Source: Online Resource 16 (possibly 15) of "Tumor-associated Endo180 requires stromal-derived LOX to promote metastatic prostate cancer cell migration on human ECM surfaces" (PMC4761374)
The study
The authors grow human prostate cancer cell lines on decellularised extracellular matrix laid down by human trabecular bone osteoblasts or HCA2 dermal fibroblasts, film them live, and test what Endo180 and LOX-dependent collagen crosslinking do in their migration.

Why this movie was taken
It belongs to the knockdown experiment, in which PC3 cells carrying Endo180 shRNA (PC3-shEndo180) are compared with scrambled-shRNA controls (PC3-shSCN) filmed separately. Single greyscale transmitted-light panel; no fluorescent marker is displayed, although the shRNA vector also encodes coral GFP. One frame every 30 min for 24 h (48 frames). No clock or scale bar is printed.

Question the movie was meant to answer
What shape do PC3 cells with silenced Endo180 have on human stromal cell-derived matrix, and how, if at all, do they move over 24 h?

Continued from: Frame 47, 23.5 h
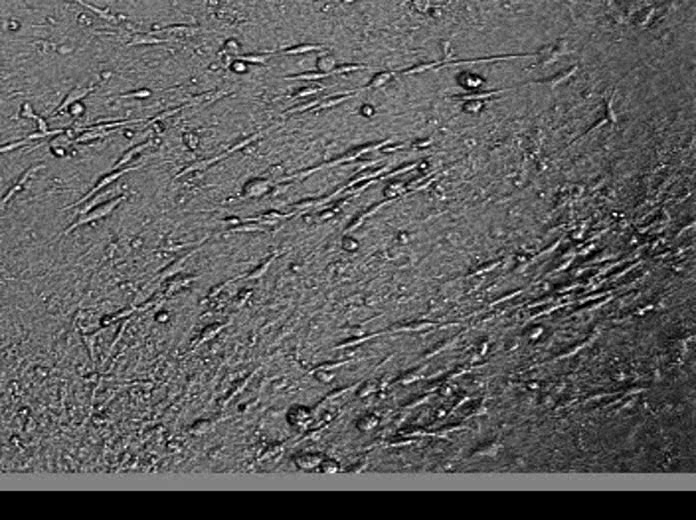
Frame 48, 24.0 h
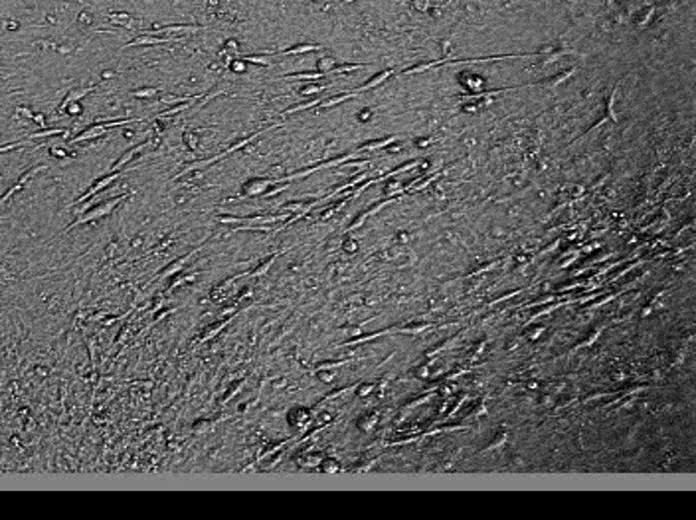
Even in the last half hour, the Endo180-depleted cells keep changing length along the shared axis, with little net travel. Left of the central group, short rounded or beaded bodies give way to long, parallel spindles, fitting continued respreading along matrix tracks. Just below the large lower sphere, a thin spindle becomes longer and better defined, so polarity is still being built there.

Other cells shorten at the same time. In the lower centre, part of a long spindle is replaced by a shorter form beside a compact body, and a lower-right spindle draws into a thicker, shorter cell. Release of tip adhesions under actomyosin tension would explain both, but early mitotic rounding is possible and no cleavage is visible. The bent-armed cell at upper right lengthens its upper arm while its bend stays in place, so it can protrude strongly without moving. The swollen oval cell beside the central spindles has neither divided nor fragmented; its fate stays open.

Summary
Endo180-depleted prostate cancer cells attach to a matrix that stromal cells left behind and appear to read its alignment as a track. At 0 h most are already thin, bipolar spindles on a shared axis, and most remain so at 24 h. Single fibres are not resolved, but the static grain of the matrix follows the cells' axis, typically within about 5°, and bends with it across the field; integrin adhesions along aligned fibres are the probable link. Over the day the cells repeatedly shorten, round up and respread, and most change shape far more than they travel.

Many rounding events fit division. The clearest is at upper left, where a spindle becomes a sphere by 7.1 h, joined bodies by 7.7 h and two in-line spindles by 8.7 h. A tight group of spheres at 12.3 h yields smaller, disordered cells at 13.8 h that realign from 14.3 h, and the central group rounds together at 21.4–22 h and is spindle-shaped again by 23.5 h. In the right-hand group the area occupied by cells roughly doubles between 4 and 20 h, consistent with proliferation, although cells were not counted. Not all rounding is mitosis: one central cell stays a sphere for about three hours, then respreads with no clear cleavage. A few cells probably died, including the ragged, formerly multi-armed one and a lower sphere that swelled without spreading.

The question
The movie answers the shape part fairly clearly: PC3 cells with silenced Endo180 are mainly elongated, bipolar and aligned, with transient rounding and a few branched or bent exceptions.

It answers movement only partly. Most cells extend, retract and make short moves along the axis, and several stay put for many hours. A minority move further: an upper-left spindle covers about two body lengths in 1.5 h (12.3–13.8 h), and an upper-centre cell goes about a cell length left and then back (18.9–22 h). Frequent rounding and 30-min gaps break identities, so more could be missed. The scrambled-shRNA film on osteoblast matrix shows more rounded, less aligned cells and faster change from frame to frame, but its matrix is also less aligned. With one field each, neither difference can be assigned to silencing; that needs replicate fields, confirmed knockdown and matched matrix.

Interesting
1. Probable daughters often respread on the mother's axis within about one hour (7.7–8.7 h). Retained fibres, matrix tracks or a cell-intrinsic memory of the axis could transmit polarity through division. I am fairly confident of the pattern, not the mechanism. Test with a histone reporter, labelled collagen and fast imaging on aligned versus randomised matrix, or after laser-cutting retraction fibres.

2. Crowded probable daughters point in several directions at 13.8 h, then align from 14.3 h. Contact between cells may briefly override matrix guidance. Confidence is moderate, from one cluster. Test by varying cell density and tracking orientation against imaged fibres.

3. Cells run in opposite directions along the same axis, and one reverses. The matrix seems to set the axis but not the direction. Confidence is moderate, from a few cells. Test by tracking sparse, nuclear-labelled control and silenced cells on the same aligned matrix and comparing speed, persistence and reversal rate.

